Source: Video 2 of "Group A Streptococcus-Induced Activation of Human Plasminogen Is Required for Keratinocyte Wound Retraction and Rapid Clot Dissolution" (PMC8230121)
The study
The authors scratch layers of cultured human HaCaT keratinocytes with a 27-gauge needle and film them live, to study how Group A Streptococcus and the human plasminogen it can convert to plasmin, a protein-cutting enzyme, affect a wound. They also film fibrin clots.

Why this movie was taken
It is the control in which ready-made plasmin (7 µg/mL) is added directly to the scratched cells, with no bacteria. It is a single panel of unlabelled transmitted-light images (the paper calls its wound images DIC), taken with a 20x objective at 37°C and 5% CO2; no fluorescent marker is shown. The cell-poor strip running from top to bottom is the scratch. The paper states one image every 2.5 min for 2 h. Scale bar 100 µm. A clock in minutes is printed at the top left, partly cut off; it appears to read 2 min in the first usable frame and 0 min in the last, so the file may loop or not run in simple time order. Follow the printed clock.

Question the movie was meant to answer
Does plasmin alone change the cell layer or the wound edges, and if so, how and when?

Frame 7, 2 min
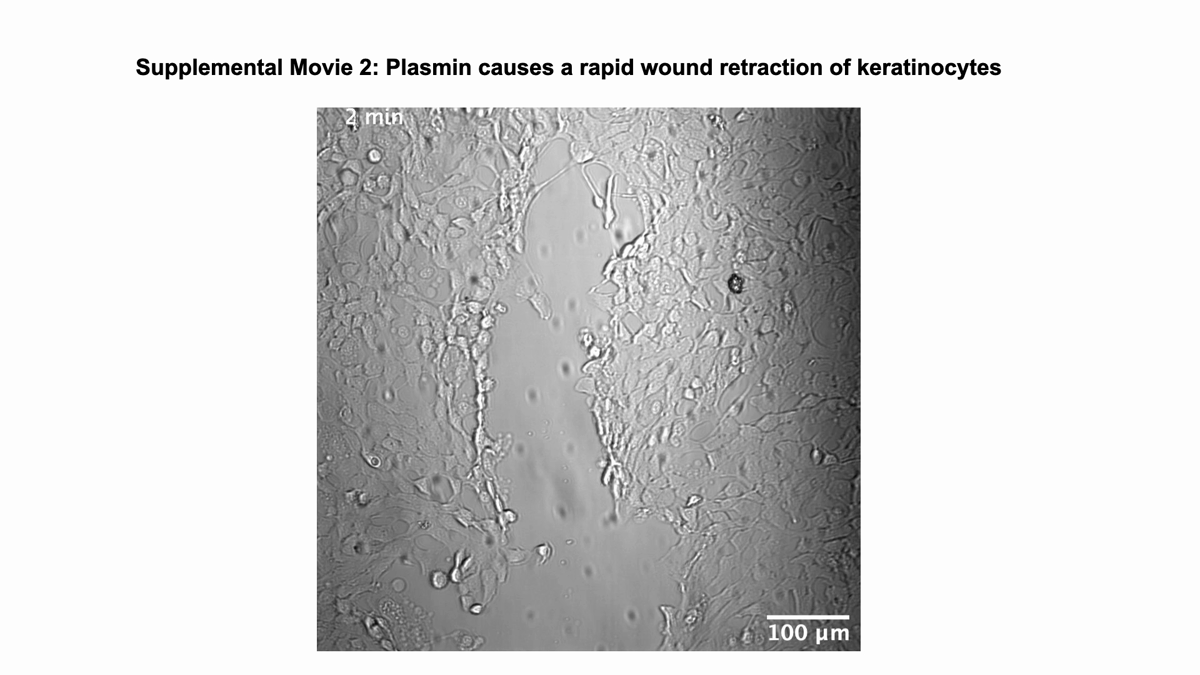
HaCaT keratinocytes form an adherent sheet, held to the dish through integrins gripping matrix proteins and to each other through cadherin junctions and desmosomes, while their actomyosin keeps the sheet under tension. In other scratch assays, edge keratinocytes flatten, extend lamellipodia and crawl in over hours, pulling followers through these junctions. Plasmin could upset that balance: it cuts matrix proteins such as laminins and vitronectin (PMC8745544), can activate matrix metalloproteinases, and may signal through protease-activated receptors. Adding it without bacteria asks whether the enzyme alone can shift the layer or its margins.

The sheet is already giving way in the first interval. At 0 min most cells are flat and joined, many with visible nuclei, with only scattered rounded cells along the cut and about 45 µm between the margins at mid-wound; by 2 min the gap is about 115-130 µm. The left margin does most of this, drawing back roughly 60 µm, far faster than crawling, while the right yields 10-15 µm. Left edge cells shorten into a crowded, rounded row, so the crowding there probably comes from retraction more than from the needle. A few cells still reach into the gap with fan-like edges, and thin strands span its upper end. Behind the left margin, some cells carry clear, round blisters beside an intact nucleus, probably early damage. The time of plasmin addition is not shown, and recoil delayed after the cut could look similar.

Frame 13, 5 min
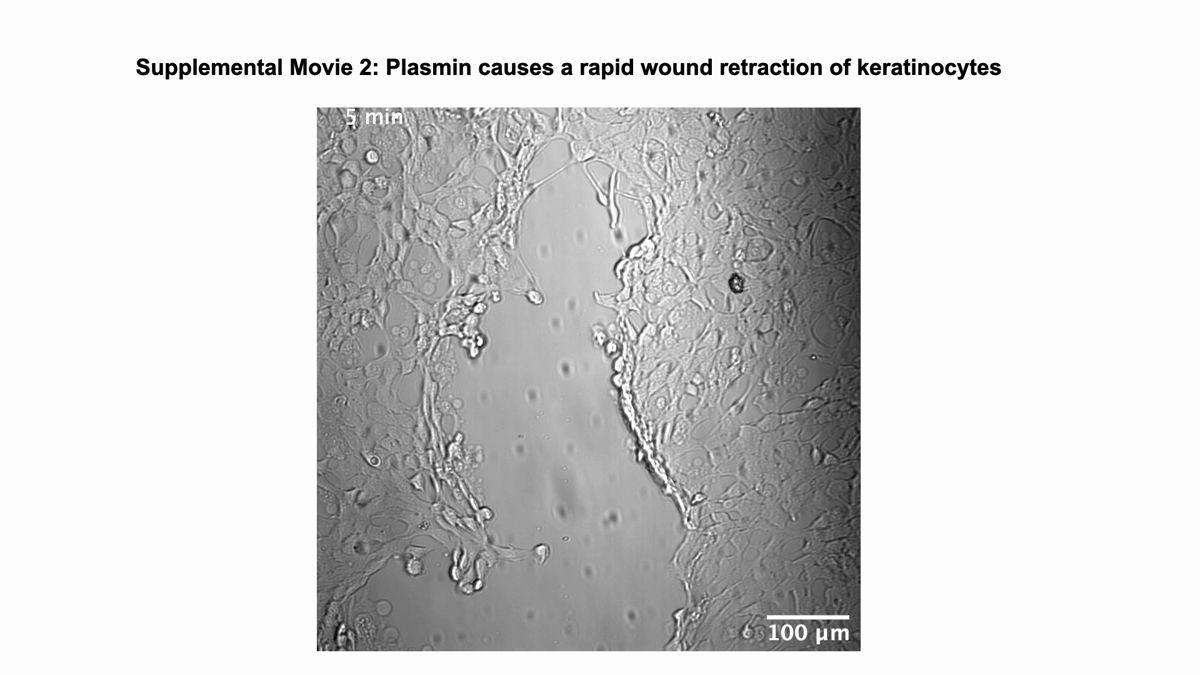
The keratinocyte sheet is pulling back from the wound on both sides: the mid-gap widens from about 115-130 to roughly 220 µm within one imaging interval. Near the lower right margin, the edge retreats 80-90 µm in roughly 2.5 min, tens of times faster than keratinocytes usually crawl. This speed suggests elastic recoil: adhesions to the dish probably give way, perhaps because plasmin cuts their matrix, and stored actomyosin tension draws the sheet inward.

The cell-cell junctions at the edge largely hold, since the right-hand edge cells gather into a continuous, thickened cord, while the left margin draws into elongated strands. Release is patchy: the strands at the upper end barely move, and a formerly fan-shaped cell at the left margin has rounded up but remains tethered by thin processes. The interior yields too. Well behind the left margin, neighbours draw apart into clear-edged spaces about 45-65 µm across, each leaving behind a cell seen as a nucleus with clear, round blisters; another space opens about 200 µm behind the right margin. These stranded cells are probably being damaged as their neighbours let go. Active contraction through protease-activated receptors could contribute, and recoil delayed after the needle cut remains possible.

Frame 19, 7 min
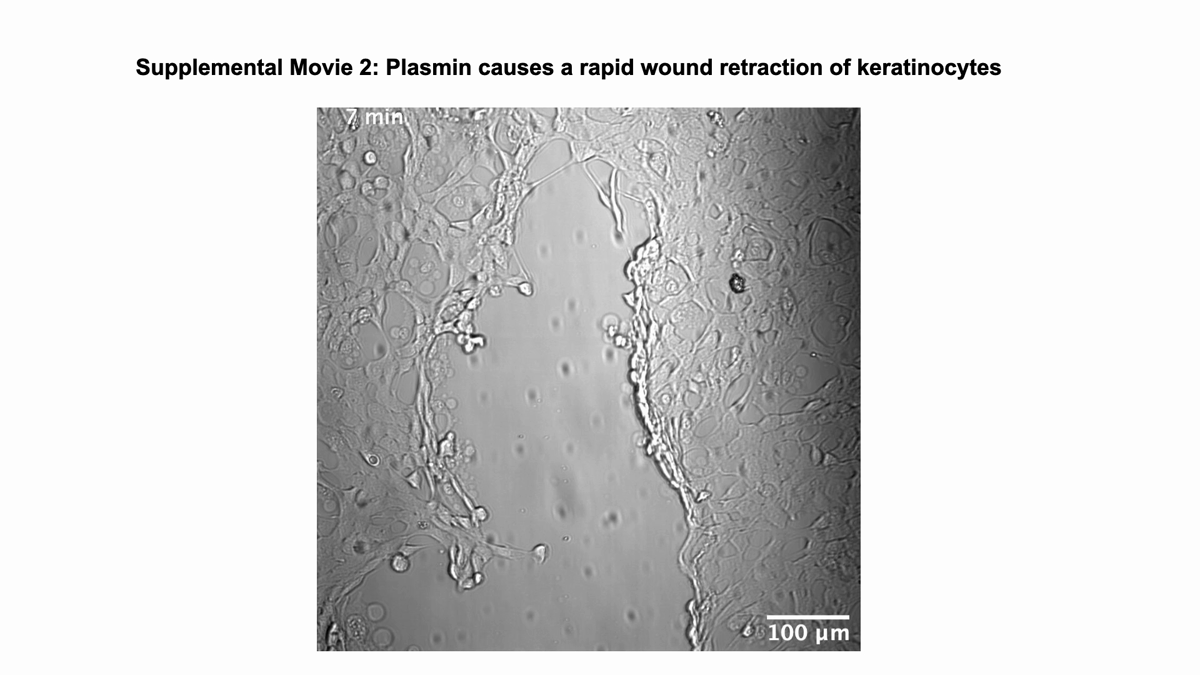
The keratinocyte sheet keeps recoiling, but more slowly and mostly on the right: at mid-gap that margin withdraws another 20-25 µm while the left moves under 10 µm, so the wound opens from about 220 to 250 µm. The slowing fits stored tension running down as remaining adhesions resist. Release now spreads along the margin. A bulge on the upper right, including a projecting fan-shaped cell, pulls back about 40 µm and joins the cord, which also thickens and becomes continuous toward the lower end of the wound. The edge straightens and its cells lie more parallel to it, as expected when connected cells share tension.

A few rounded cells lag in the gap. Many cells over 100 µm behind the right margin barely shift, so the large displacement is concentrated near the edge, but loss of grip is not: the spaces behind the left margin gain smoother, thicker borders, and the one far behind the right margin stays open and enlarges a little. The stranded cells inside still show a compact nucleus while their clear blisters swell. Plasmin reaching the matrix under the whole sheet would explain such scattered failures, although tension spreading from a torn sheet could look similar.

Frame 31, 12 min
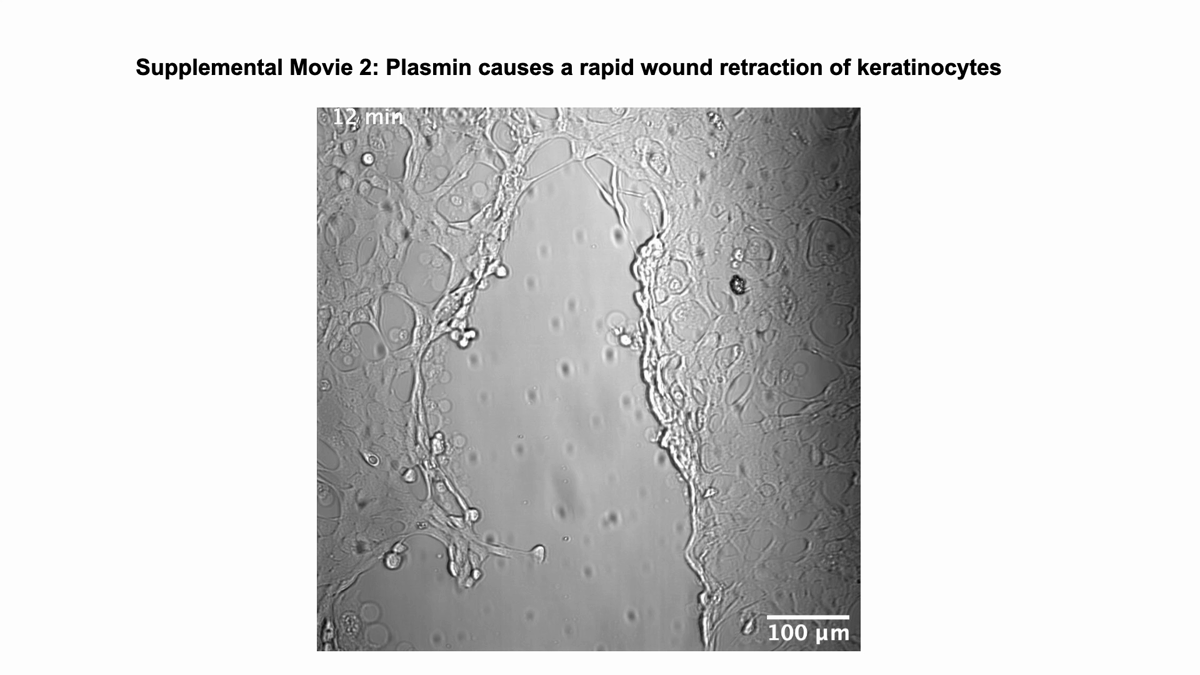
The keratinocyte sheet is still retracting, but the fast recoil has faded into a creep: mid-gap widens from about 250 to 270 µm over 5 min, at roughly a third of the previous rate. Most of the remaining tension is probably now balanced by adhesions that still hold, so further movement waits on those sites giving way. One such release appears at the upper left, where the rounded, tethered cell is pulled about 30 µm into the margin by 10 min, its thin process disappearing, and then nearly stops.

On the lower right, the cord broadens as cells pile up behind it, so the cells farther back still resist. At the upper right, the edge bows into a smooth arc between fixed points, as a tensed, junction-linked margin would. The strands at the upper end and the long process at the lower left stay anchored. In the clearest space behind the left margin, the stranded cell's nucleus loses its sharp outline between 10 and 12 min while its largest blister swells, so that cell is probably dying. The stepwise yielding fits gradual matrix cutting by plasmin, but delayed mechanical peeling could also produce it.

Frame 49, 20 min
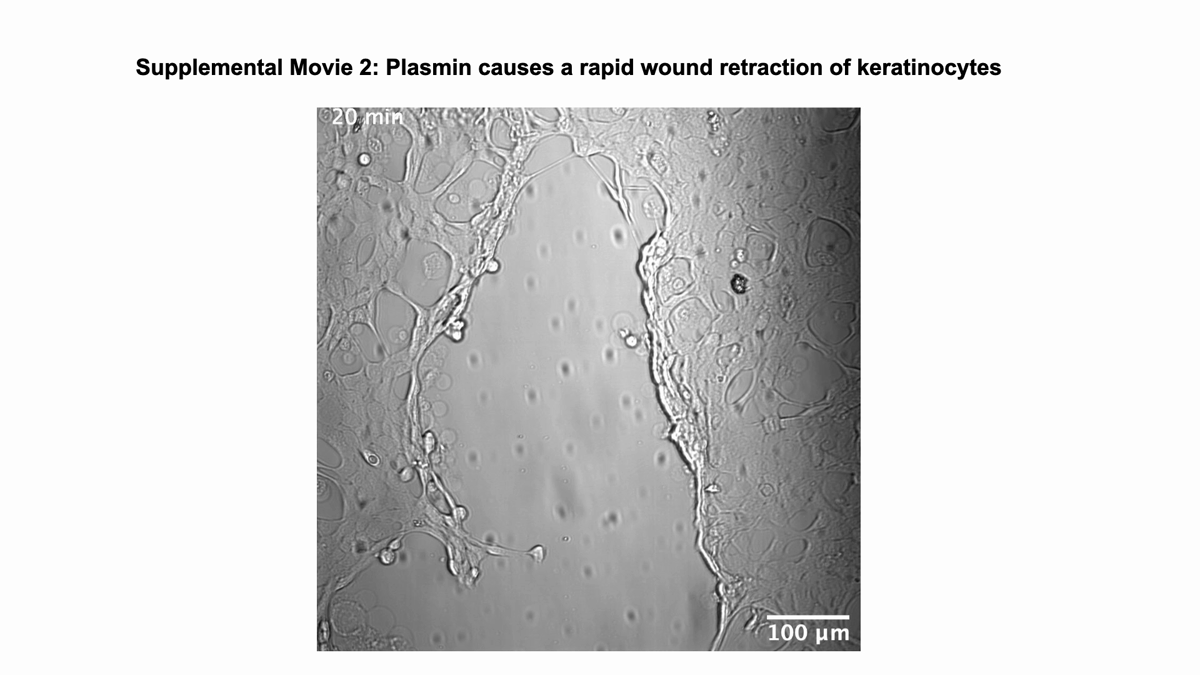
The keratinocyte sheet is settling into a slower creep, with retraction concentrated where individual anchorages yield. Mid-gap widens about 15 µm in 8 min, to roughly 285 µm, at about half the previous rate. The largest movement is at the lower right, where the cell cluster pinning the cord shifts 20-25 µm outward in steady steps. The thin cord above is drawn along with it and stays continuous, so junctions still transmit force as substrate grip fails.

On the left, rounded cells draw 10-15 µm into the margin, but the long lower process and upper strands hold. One rounded cell beside the right cord moves with it, so it is coupled to the sheet. Some stranded cells now look lethally damaged. Behind the left margin, one nucleus turns granular and the remnant swells to a disc about 27 µm wide; at the upper right, an elongated edge cell rounds into a similar granular body on a short stalk. Swelling with blisters resembles oncosis (PMC11322923), but no viability marker is shown. Spaces behind both margins enlarge, including the one far behind the right edge. Continued plasmin cutting of residual matrix is plausible; relaxation of the torn sheet remains an alternative. No edge cell visibly crawls forward.

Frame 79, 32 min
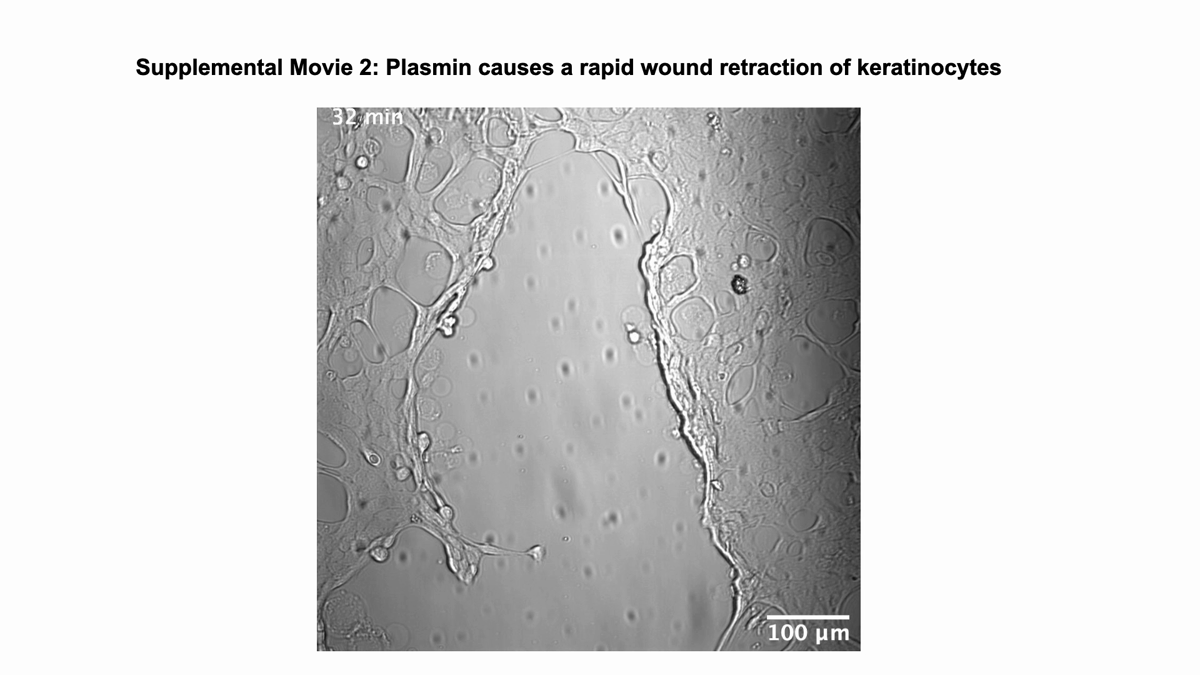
The keratinocyte sheet now yields from within as well as at its edge. Mid-gap widens about 15 µm in 12 min, to roughly 300 µm, a creep of just over 1 µm per minute. Inside the sheet, the space far behind the right margin grows from about 65 to 85-100 µm across, while others open or sharpen behind the upper right cord. One clears under the arched strand as its stalked granular body draws down to the cord, and two just below gain strong outlines, the upper before the lower. As the cord is held under tension, weaker contacts or anchorages behind it probably fail; a focus change would not create new borders in sequence. The pale granular discs inside several spaces are best read as swollen remains of cells left behind, since one formed around a nucleus already there at 0 min.

At the lower right, the pinned cluster gives way another 15-20 µm, gradually. Rounded cells on the left margin draw in about 10-18 µm, whereas the long lower process keeps its anchor. Continued matrix cutting by plasmin fits this uneven yielding; spaces left by dying cells are an alternative.

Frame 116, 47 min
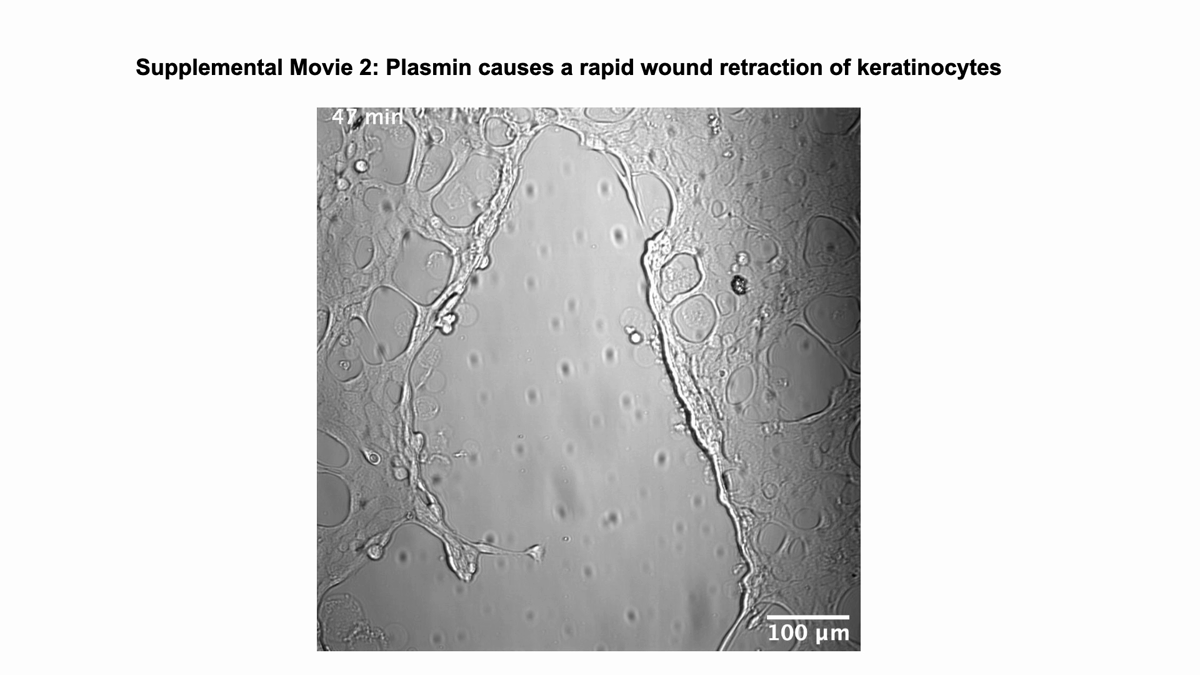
The keratinocyte sheet is still losing anchors one by one, with mid-gap opening about 15 µm in 15 min, so the creep holds near 1 µm per minute. At the lower right, the pinned bend in the cord gives way and the margin straightens, moving outward about 30 µm, so its cells still carry tension as their grip fails. The thin strand across the wound's upper end, already thinning, fades from about 40 min and is gone by 45 min, leaving a short stub on the left margin. It probably broke or detached, but the margins beside it hardly move, so it carried little load.

Spaces more than 100 µm behind the right margin have sharper, thickened borders, so cells far from the edge keep gathering into strands. On the left, pale granular discs stay put as the margin draws away. They are probably remnants of dying cells no longer coupled to the sheet. The long lower process holds. Continued matrix cutting by plasmin fits this steady spread, although delayed tearing under tension could also explain it.

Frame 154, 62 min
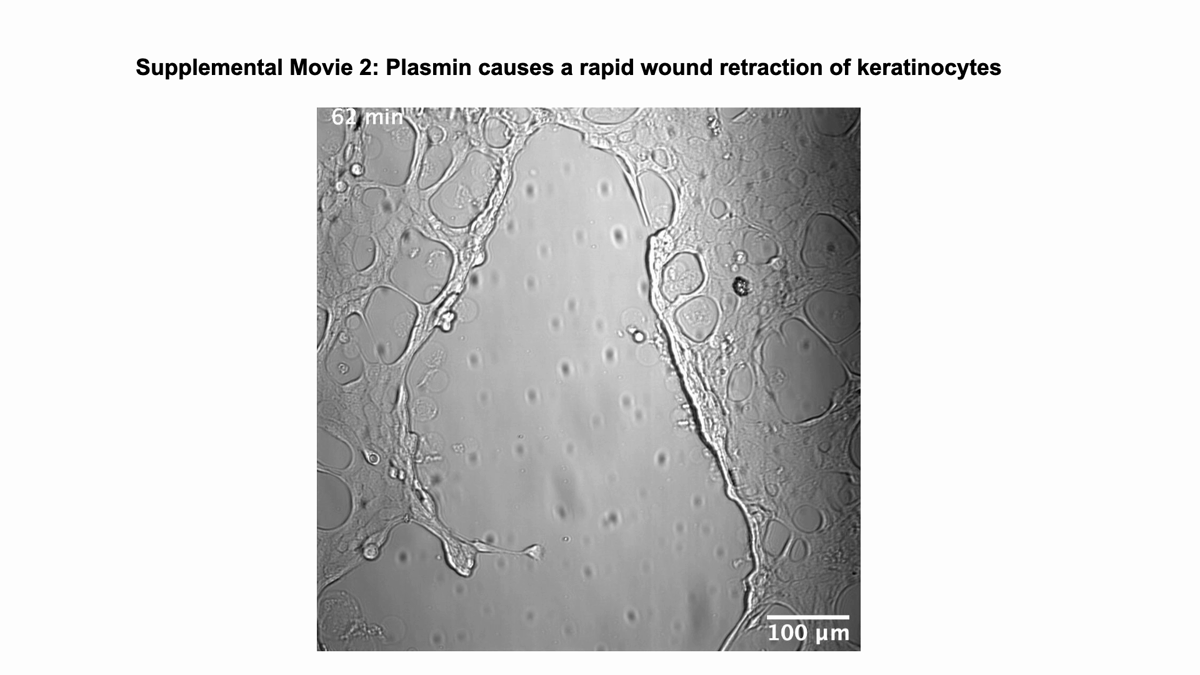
The keratinocyte sheet is not yet in balance: mid-gap widens by about another 15 µm in 15 min, to roughly 330 µm. The creep has kept near 1 µm per minute since about 20 min. Purely elastic relaxation should slow progressively, so this steady pace suggests that grip is still being released, or that the cells go on contracting. At the lower right, the cord that had straightened now bows outward about 15 µm below a newly visible bend. Grip there has probably failed faster than just above, while the continuous cord shows that cell-cell links still carry the load.

On the lower left, rounded edge cells draw back about 10 µm, leaving fine, short threads pointing into the gap. These are probably retraction fibres, stretched from adhesions that have not yet let go; the long lower process also holds. Behind both margins, spaces gain thicker, sharper borders, and a large one far behind the right edge widens slightly, so cells deep in the sheet are bundling into tensed strands. Slow matrix cutting by plasmin fits, though continued contraction of a damaged sheet could look alike. No edge cell advances.

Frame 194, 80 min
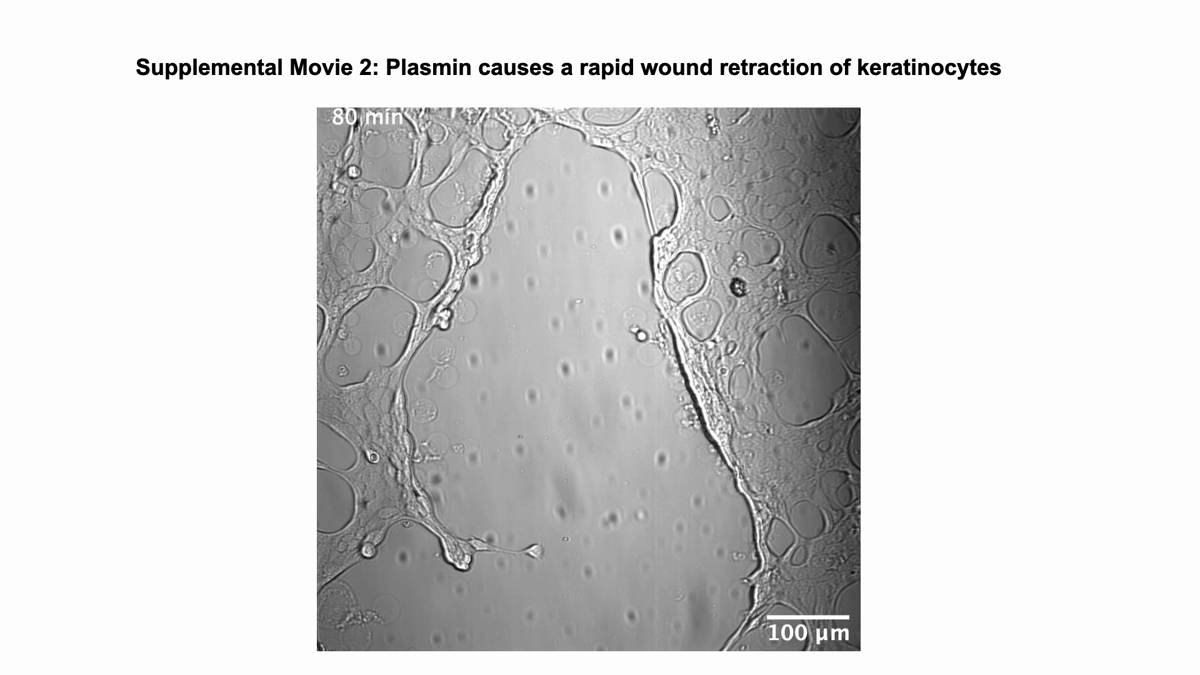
The keratinocyte sheet begins to approach mechanical balance at its margins, while cells behind them keep thinning into a network of tensed strands. Mid-gap widens by about 10 µm in 18 min, roughly half the earlier creep rate. The clearest change lies behind the left margin, where the partition between two neighbouring spaces is lost between 65 and 67 min and they join into one larger space. The thin process forming it probably let go, and over the next 10 min its neighbours are drawn out into a smooth, thick border, as tension would do.

At the lower right, the bend seen at 62 min gives way by about 15 µm and the cord becomes a smoother arc without breaking, as expected if another grip site failed while cell-cell links held. Spaces behind the right margin also sharpen, and the large far one widens slightly. The long lower-left process remains anchored, so its adhesion is unusually resistant.

Slow plasmin cutting of matrix fits, but continued contraction of the sheet could produce the same pattern. No edge cell crawls forward.

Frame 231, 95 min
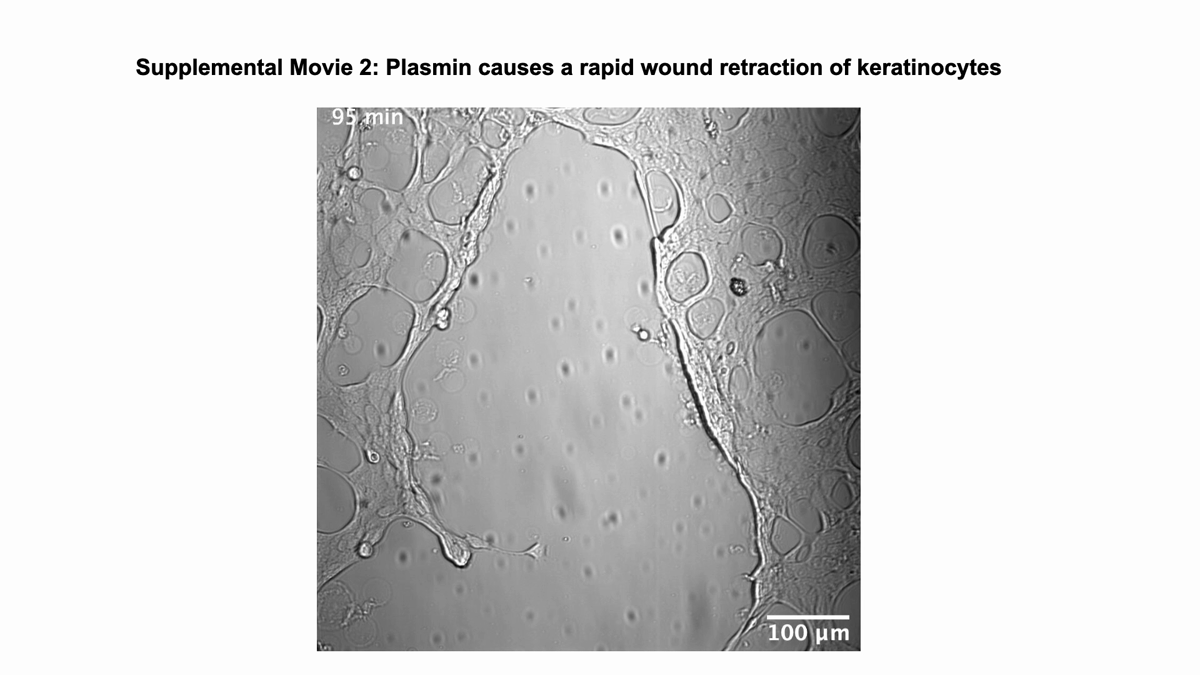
The keratinocyte sheet is now almost in balance: mid-gap widens by no more than about 5 µm in 15 min, so most remaining tension is probably carried by adhesions and cords that hold. The clearest yielding is at the upper right, where a small notch forms by 87 min at the lower end of the thin strand bridging the arched space, and then changes little. Cells just below the strand probably lost a local grip and drew back by a few micrometres, while the strand itself stayed intact. The granular disc inside that space changes its texture and shifts by several micrometres from about 87 min, so its last attachment is probably loosening.

Behind both margins, cells continue to bundle slowly around the spaces, whose borders become slightly smoother and thicker, and the large space far behind the right edge widens marginally. The long lower-left process stays anchored at its fan-shaped tip. The plateau suggests that plasmin-sensitive attachments are largely spent or that tension has run down; this movie cannot distinguish these, or exclude declining enzyme activity. No edge cell visibly crawls forward, so closure has not begun.

